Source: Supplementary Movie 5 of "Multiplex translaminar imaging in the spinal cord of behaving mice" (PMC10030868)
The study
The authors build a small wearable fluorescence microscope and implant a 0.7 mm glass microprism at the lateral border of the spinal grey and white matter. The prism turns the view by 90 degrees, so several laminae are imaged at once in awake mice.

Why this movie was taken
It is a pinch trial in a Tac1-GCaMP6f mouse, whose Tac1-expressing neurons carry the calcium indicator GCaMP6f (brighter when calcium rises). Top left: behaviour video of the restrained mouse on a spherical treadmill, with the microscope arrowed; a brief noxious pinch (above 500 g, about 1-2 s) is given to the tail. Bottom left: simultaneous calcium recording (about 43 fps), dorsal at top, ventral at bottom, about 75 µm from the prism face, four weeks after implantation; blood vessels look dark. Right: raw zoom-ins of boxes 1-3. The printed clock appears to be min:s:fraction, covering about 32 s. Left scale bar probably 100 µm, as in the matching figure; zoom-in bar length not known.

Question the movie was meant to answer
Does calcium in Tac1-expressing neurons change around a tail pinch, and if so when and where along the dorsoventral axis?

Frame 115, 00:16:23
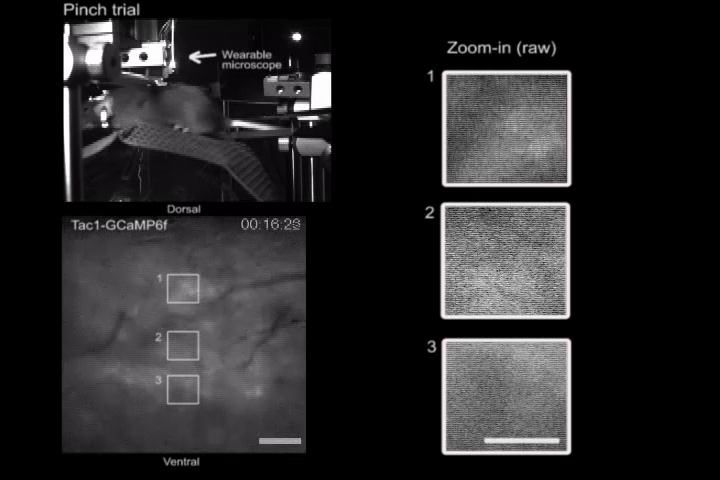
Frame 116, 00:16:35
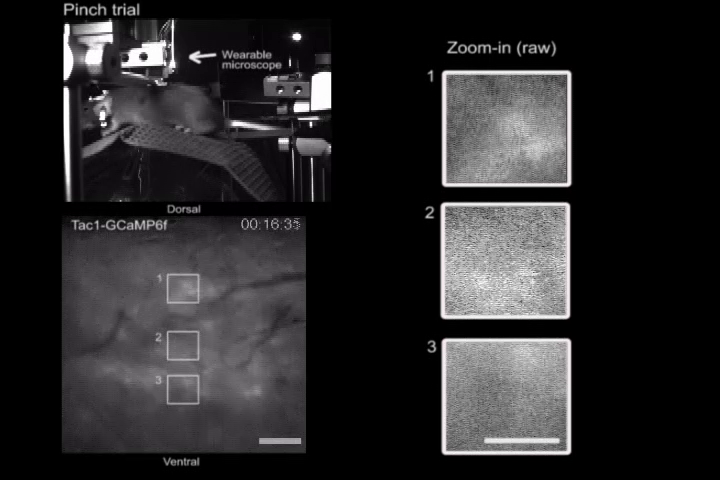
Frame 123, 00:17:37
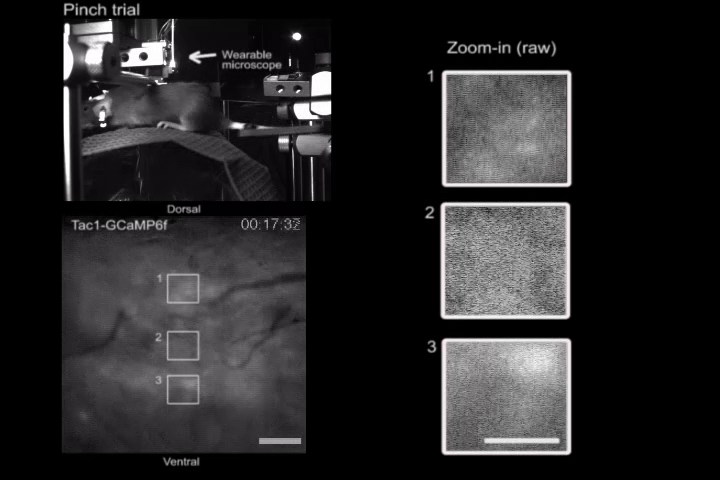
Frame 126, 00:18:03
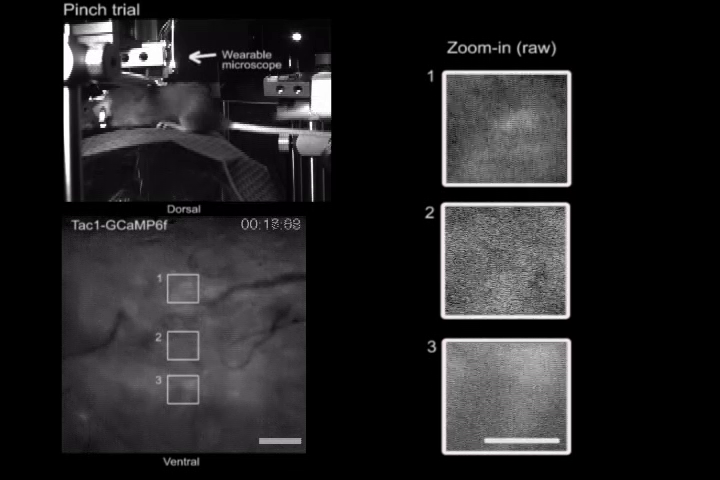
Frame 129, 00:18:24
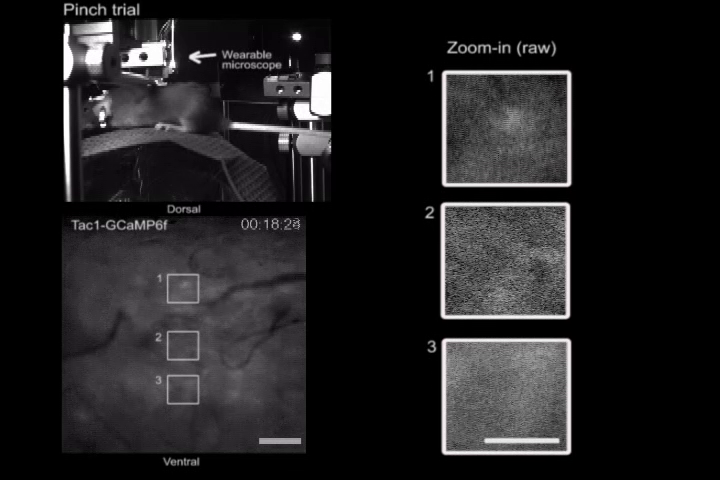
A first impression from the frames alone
A ventral Tac1 source keeps gaining calcium after the grip opens, while dorsal sources decline. Seen: the box 3 patch is weak at 16.35 s, when boxes 1 and 2 are near maximum. It is brightest near 17.4 s, after the jaws have reopened, the hindlimb has stepped and the treadmill has turned, and it is largely gone by 18.3 s. Boxes 1 and 2 fall over the same period, so a single focus or illumination change does not explain the opposite signs. Known: Tac1 neurons also occur below the superficial dorsal horn. Inference: this cell or cluster may follow the step, proprioceptive return or release of the grip, or a slower polysynaptic nociceptive relay, so the Tac1 population may contain a movement- or release-linked subset. One trial, overlapping movement and a possible local depth shift limit the claim.

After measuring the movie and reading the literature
Late bright spot: probably staggered pinch response
In one tail-pinch trial, one small spot in the deeper part of the imaged mouse spinal cord peaks a fraction of a second after its surroundings, but most of its rise comes before the visible step and several dorsal spots peak as late or later, so the movie does not show that these cells follow movement or release of the grip.

The deciding tests could not be run: there is one trial, no reference channel, no second Tac1 movie and unreliable release timing. What follows concerns one spot.

The spinal cord of this mouse answers a tail pinch with a broad wave of calcium in Tac1 neurons. Does one spot in the most ventral zoom box mark a movement- or release-linked subset?

The spot is real and late. It peaks at frames 122-123, the latest of 12 positions sampled, and its local contrast rises from near baseline to 30 grey levels (baseline SD 2.3). It is not saturation, and most vessel displacements are about one pixel or less.

The contrast drawn by the first reader is too strong. At frame 116 the spot already has 69% of its peak. Its half-rise, frame 115, is shared by 9 of 12 positions, and by frame 119, before the hindlimb and ball appear in a new position, it has 85%. Its lag is about 0.15-0.2 s behind boxes 1 and 2 and under 0.1 s behind neighbouring tissue. Two dorsal spots in box 1 have peak contrast at frames 124 and 128. Across 34 foci, 12 of 20 dorsal and 8 of 14 deeper ones peak at frame 121 or later (p=0.42 for timing), although some may be unmasked as glow fades. The spot lies near 390 µm, where Fig. 5b plots the strongest pinch response.

I infer ordinary staggering within one pinch response, about 65% likely, with local tissue displacement the main rival (about 20%): the bright patch drifts roughly 8 µm, more than the vessels do, and full-frame registration would not remove depth motion (Methods).

Three measurements go against me. The contrast step comes at frame 121, right after the posture change. The part not predicted by other regions is roughly 38% of the rise, though it begins by frames 118-119. And during earlier tail contact the surrounding tissue brightened but this focus did not appear. Ball and body motion also rises at frames 115-116, so movement overlaps the whole response.

The source paper gives staggering in aggregate, 2.20 s per region against 3.29 s overall, and no significant response to running in 8 recordings, which does not test release. PMC4853475 found pinch transients that start at onset and scale with pinch duration. Left as new is only this spot's timing.

A caution for users of the movie: the caption says no locomotion, yet the ball is displaced between frames 119 and 120, and plotted pressure ends about a second before the jaws visibly part. A release-linked component stays possible, at about 6%.

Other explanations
1. Local tissue displacement or depth shift of an already active source: about 0.20 as main cause, a probable contributor. For: the brightness centroid in zoom 3 moves from (8.9, 77.1) at f117 to (16.3, 86.2) at f122, about 5 µm down and 6 µm right; an upper focus loses contrast as the patch gains it. Against: vessels move by about 1 panel pixel (2.3 µm) or less at most positions over f116-125 (imposed shift of 2,3 pixels recovered); vessel contrast has no step at f119-120; box 1 foci do not move together. Out-of-plane motion is untested.

2. Movement-, proprioception- or release-linked Tac1 subset: about 0.07. For: contrast step at f121 beside the posture change; unexplained residual of 48 levels. Against: half-rise shared with the rest; residual starts by f118-119; late dorsal foci; the paper finds no significant run-evoked response in 8 recordings from 3 mice, though that test covers running, not release or a postural jerk, and could miss a single small spot. Release timing is unreliable: pressure ends near 16 s in Fig. 5b, the jaws part between f119 and f123 in the video, and behaviour images at f115-119 look blurred or held.

3. Slower polysynaptic nociceptive relay: about 0.05. It predicts late onset; a late peak with shared half-rise is seen. Not separable at 7 frames/s.

4. Illumination, display scaling or saturation: about 0.03. Edge strips fall smoothly after f115, no saturation, and the focus is local.

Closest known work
Nearest: PMC10030868 (source, opened): the same recording, with staggered ROI activity in aggregate and no significant run response. Left as new: only the timing of this one patch in one trial.

PMC4853475 (opened): awake mice, tail pinch, one-photon imaging; pinch transients start at pinch onset and scale with pinch duration (37 cells, 4 mice); running raises firing without the pinch pattern. Differs: dorsal window, not Tac1-restricted, no deep laminae. Its pinch-locked timing favours the ordinary reading but does not test this spot.

PMC5302415 (opened): substance P precursor neurons in laminae I-III and occasionally deeper; 47% of excitatory ones in laminae I-II pERK-positive after pinch. No timing.

PMC4123881 (opened): pinch-evoked calcium in dorsal horn neurons in three dimensions, with large transient motion artefacts; not Tac1, 1.3 s filter.

PMC9440908 (opened): dorsal horn cell-type imaging; my keyword search found nothing on Tac1 or offset.

Searches (titles and abstracts only) showed no paper on release- or step-locked Tac1 spinal neurons.

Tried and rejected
Display saturation (none). Skipped clock at f119-120 (steps even). Full-field xy drift as sole cause (vessel tracking with imposed-shift control; the first script failed). Global focus or illumination step. Dorsoventral gradient in peak time (34 foci, no ventral delay). The full-panel peak map gave median peaks of f115-117 in every depth row because of a brightness step at f113-114 and diffuse glow, so it was not used for spot timing. Earlier tail contact, f60-70, jaws around the tail and no ball movement: another part of box 3 rose to about 0.67 of its pinch peak and the patch area to about 0.38, but the patch's local contrast stayed at 4-12 against a baseline of 8. So its tissue brightens without a step, but the focus itself did not appear, which leaves the focus specific to the pinch/posture episode in this recording.

